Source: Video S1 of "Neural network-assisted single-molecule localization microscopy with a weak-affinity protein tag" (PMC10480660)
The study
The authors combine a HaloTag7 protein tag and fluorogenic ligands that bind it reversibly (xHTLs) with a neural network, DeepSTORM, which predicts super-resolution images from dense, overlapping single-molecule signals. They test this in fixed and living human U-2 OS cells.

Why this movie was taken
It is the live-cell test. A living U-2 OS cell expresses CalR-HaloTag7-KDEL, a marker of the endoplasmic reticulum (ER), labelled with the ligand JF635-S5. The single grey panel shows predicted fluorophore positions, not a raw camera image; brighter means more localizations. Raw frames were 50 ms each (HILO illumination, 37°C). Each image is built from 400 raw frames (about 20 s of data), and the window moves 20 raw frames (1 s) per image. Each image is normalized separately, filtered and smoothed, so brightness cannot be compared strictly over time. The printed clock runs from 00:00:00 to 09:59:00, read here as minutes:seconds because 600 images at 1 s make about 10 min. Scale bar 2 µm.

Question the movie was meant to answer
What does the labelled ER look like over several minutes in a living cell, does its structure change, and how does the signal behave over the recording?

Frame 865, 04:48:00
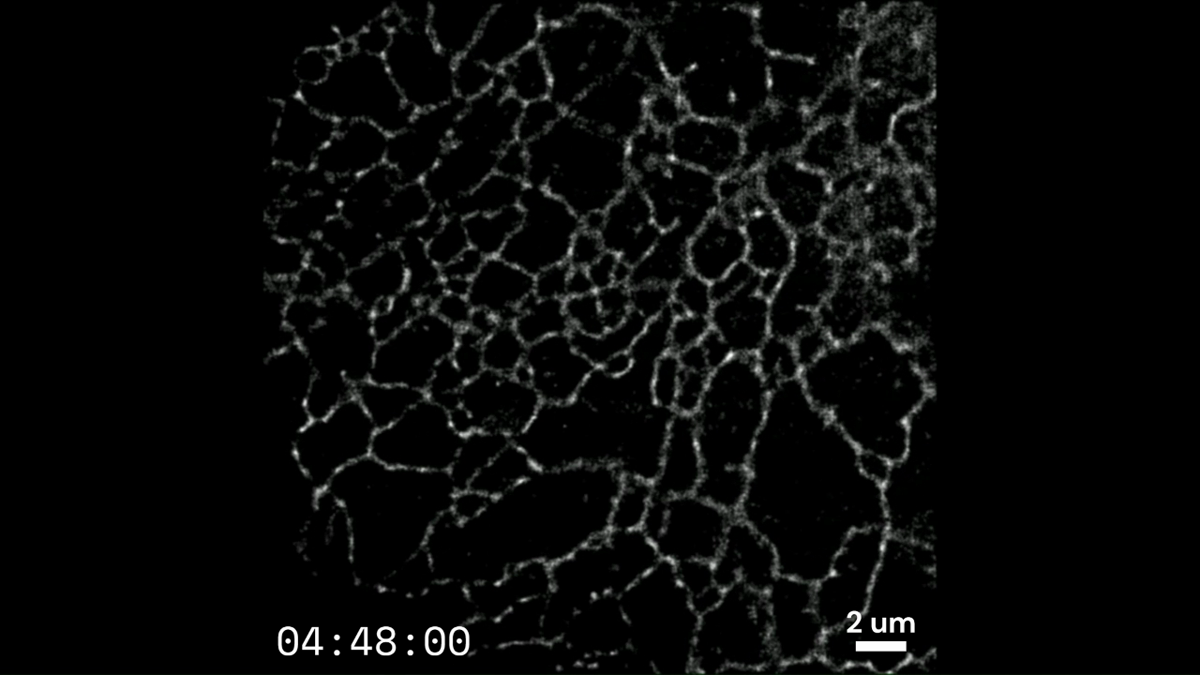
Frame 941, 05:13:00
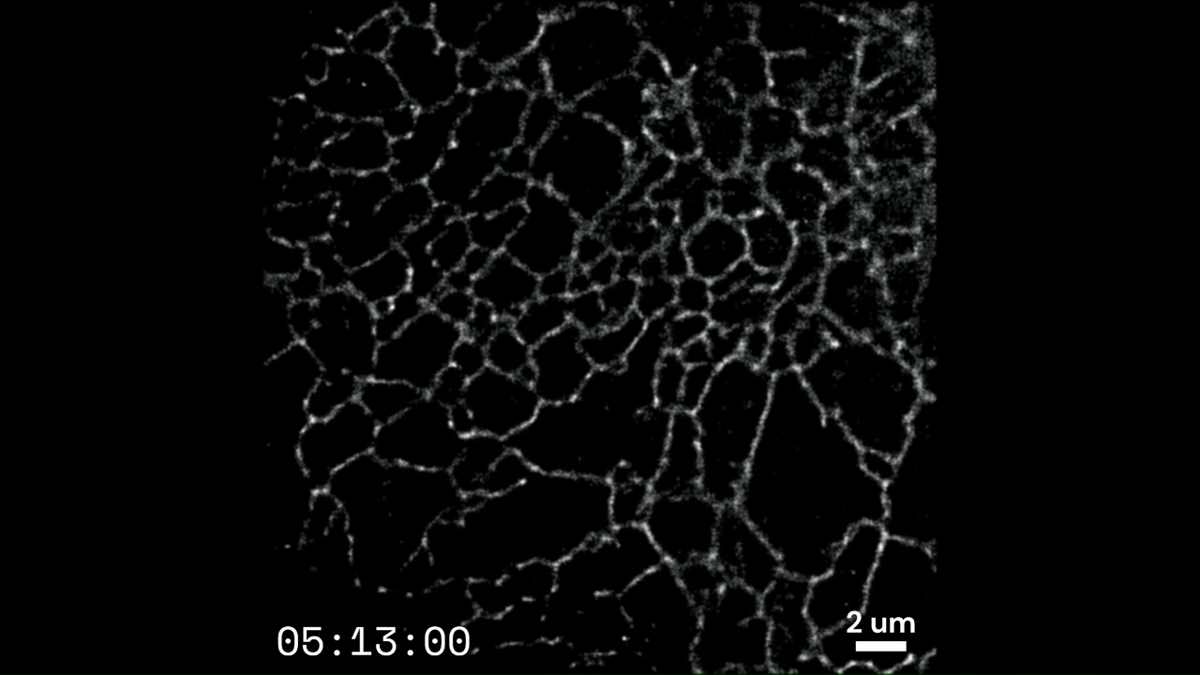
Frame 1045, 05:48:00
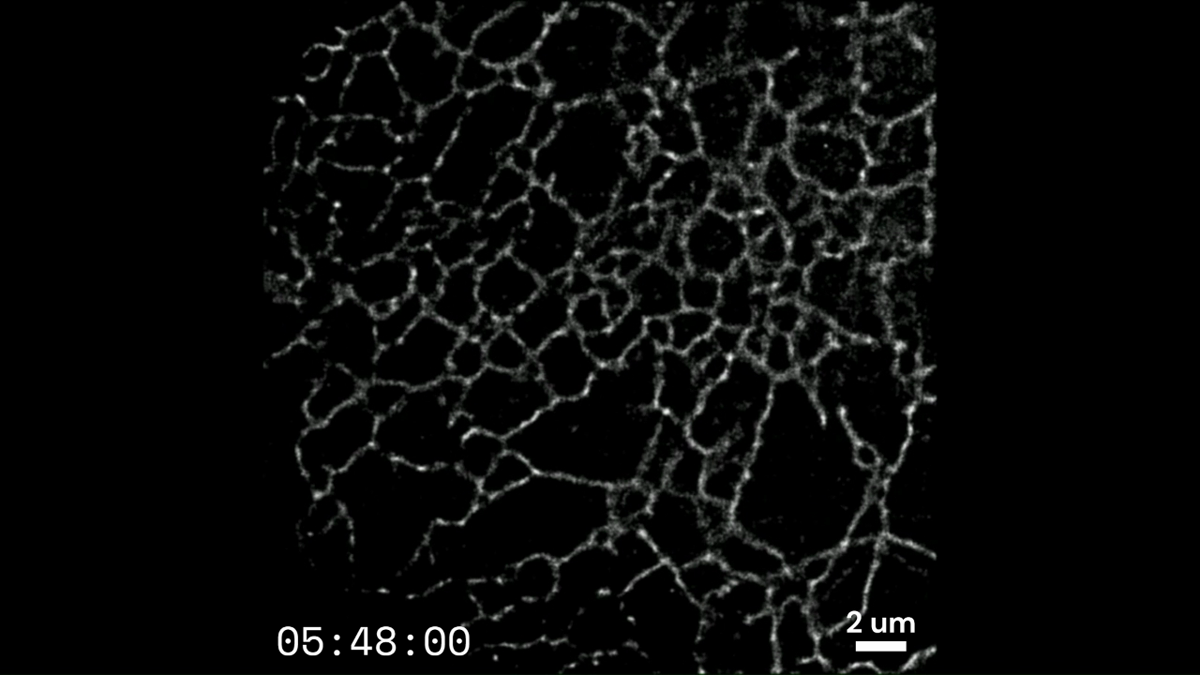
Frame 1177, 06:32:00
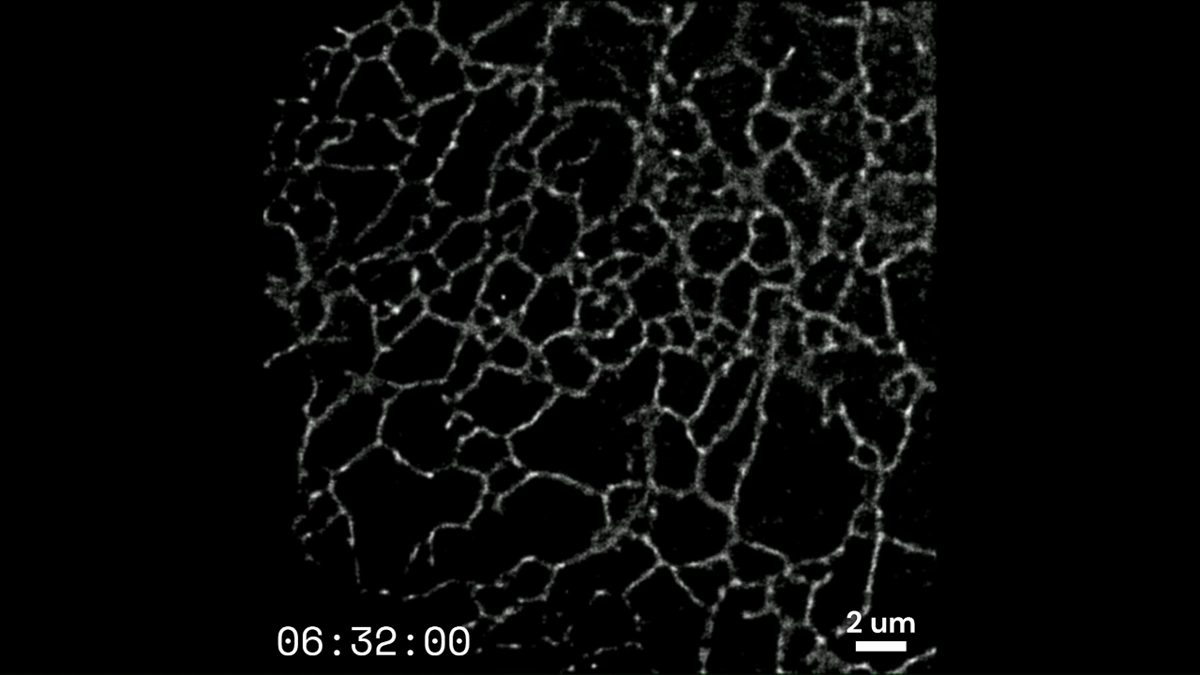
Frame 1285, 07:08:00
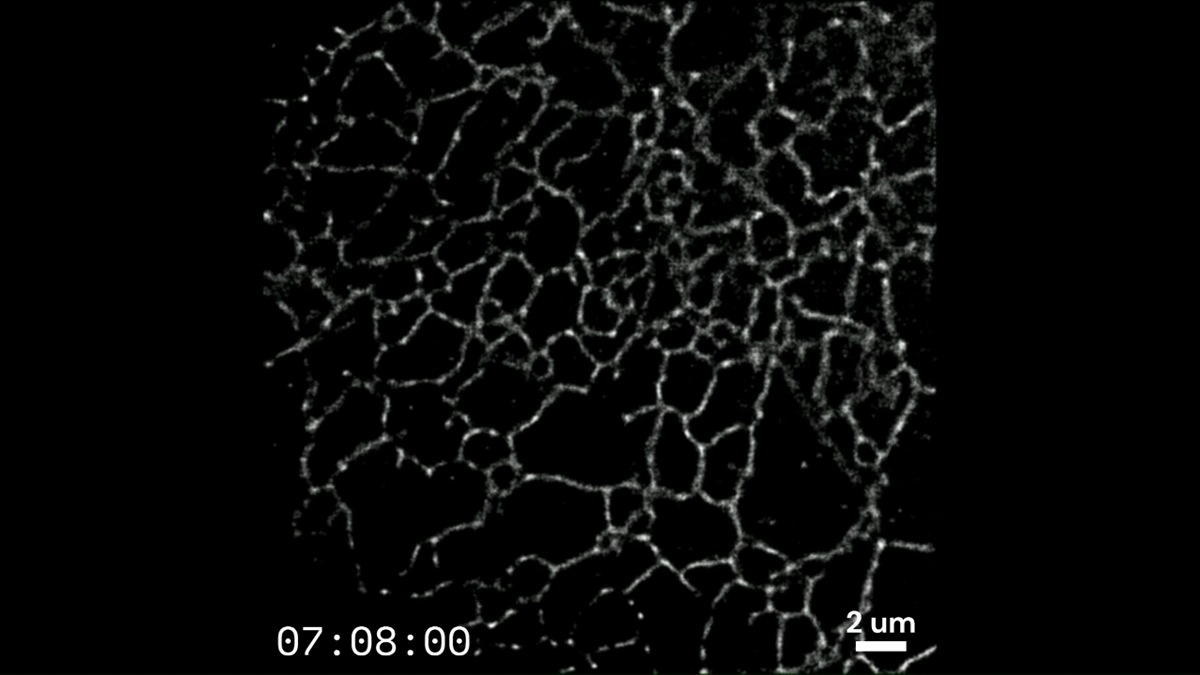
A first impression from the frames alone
A bright ER node appears fixed for nearly three minutes while the tubules around it are replaced. Frames: in the close-up, a bright spot at the top of the shared wall lies at nearly the same place at 4:34, 4:48, 5:13, 5:25, 5:48, 6:32, 6:50, 7:08 and 7:25. Meanwhile the left polygon is lost, a strand crosses the right one and disappears, and roofs are rebuilt. A corner remains near this place at 7:52-8:33. Most nearby links change within tens of seconds. Inference: the node may be tethered, for example at a plasma-membrane contact, an adhesion, a stable microtubule or another organelle, and may organise the mesh. Being luminal, the bright signal could be a local swelling or accumulation of marker.

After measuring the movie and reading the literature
A bright ER spot holds still amid remodelling
One bright spot in one cell's endoplasmic reticulum stayed within about 140 nanometres of one place for roughly three minutes while neighbouring tubules were rearranged, but several other points in the same network were as still, and such fixed ER points are already known.

The endoplasmic reticulum of a spread cell is a mesh of tubules that slide, fuse and retract within tens of seconds. The first reader saw one bright point that seemed to stay put while the mesh changed. For this one spot, in one cell, the pixels agree. It forms one continuous streak and for about 190 s stays within 136 nm of its median position, with a spread of 50 and 27 nm. Of 760 tracked spots, 72 survive the window; this one is the second stillest and the brightest.

Several measurements weaken the claim. After drift correction it ranks sixth of 72. Over the movie, 28 of 344 long tracks have a stretch as still, and its 60-s displacement is only at the 15th percentile. The ring around it changed less than around random ER positions (correlation 0.42 against 0.12 after 171 s). The anatomy also differs from the description: the spot begins as a separate blob half a micrometre from the shared wall, a roof reaches it near 5:10-5:20 and the wall near 6:20; it fades near 7:30, and the later corner lies aside.

The best reading is a temporarily held, marker-rich ER point where tubule ends land and leave. It is nearly always linked to ER at a low threshold, and strands end on it in turn. What holds it, or whether anything special does, is untested: there is no second channel. An ordinary slow junction is a serious rival. So is stuck or aggregated label: the spot's rise and loss each take about one averaging window, an isolated dot has similar size and brightness, and 6 of 842 mostly isolated central tracks last at least 170 s. That the node organises the mesh is not supported.

The source paper does not report it; the text passages, all three figures and both supplements show only general ER dynamics and constant signal. The phenomenon is known. Nearest is a model of mammalian ER with pinned nodes; plant ER remodels around fixed nodes, and some contacts between ER and plasma membrane barely move for over ten minutes.

What is left is one measured example of a known kind, of low interest without a marker for contact sites, adhesions or microtubules.

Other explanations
1) Tail of ordinary junction mobility with no special tether, 28%. For: 28 of 344 long tracks as still; 15th-percentile 60-s displacement; rank 6 of 72 after drift correction; slower-than-usual turnover around it. Against: most persistently bright of 127 with one other.
2) Stuck dye or immobile HaloTag aggregate on or near the ER, 18%. For: rise and loss take about 16-20 s, the averaging window, so could be abrupt; an isolated dot has similar size (236-247 against 261-315 nm) and brightness; isolated puncta can last: of 842 mostly isolated central tracks 25 last >=100 s and 6 last >=170 s, one 427 s, so lifetime does not exclude this. Against: those are isolated in over 70% of frames, the target in under 1%; strands end on it; it wanders about 190 nm (the brief isolated dot ranged 25 nm in y and 91 nm in x). Haze could hide an unattached particle early on.
3) Different junctions passing through: under 4% in the bright phase; possible before about 4:12.
4) Drift, splicing or display scaling as cause: excluded for position. Brightness is normalised per image, so absolute intensity is not interpretable.

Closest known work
Nearest: PMC11494354 (opened passages), the ER as an active liquid network. Same: mammalian ER that rearranges, with nodes pinned to static structures and unpinned; it cites plant ER points persistent over minutes. Differs: pins are modelled. Left as new: one measured luminal-marker example in a U-2 OS cell, with no tether identified.
PMC7094074 (opened passages): plant ER shows 'rapid and extensive remodelling around a number of fixed nodes' (citing Lin 2014). Same phenomenon, plant cells.
PMC10917420 (opened passages): ventral ER-plasma membrane contacts in Caco-2 cells barely move (about 400 nm/min), generally persist over 10 min, and are anchored at focal adhesions by VAPA. A possible tether; contact marker, not luminal.
PMC6588657 (opened passages): states that lunapark-enriched junctions are more stable. Molecular, no fixed luminal spot.
PMC6742417 (opened passages): stable luminal nanodomains on tubules in 4-s movies. Same bright luminal sites, much shorter time.
PMC11935122 (opened passages): long STED movies of calreticulin-KDEL ER with network metrics; no node persistence seen in those passages.
PMC5021524: opened, no relevant passage returned.

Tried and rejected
First position estimate was 12 px off because of the sheet label strip; corrected. Drift as cause: rejected, but correction lowers the rank from 2 to 6 of 72. Different junctions passing through: rejected for the bright phase. Brightness predicting stillness: negligible. Common motion with the neighbouring punctum: not found. Lifetime as an argument against stuck label: dropped, since 6 mostly isolated tracks last 170 s or more. One of the stillest spots (228,375) is a dim, mostly isolated dot in a hole. Tether identity: not testable.

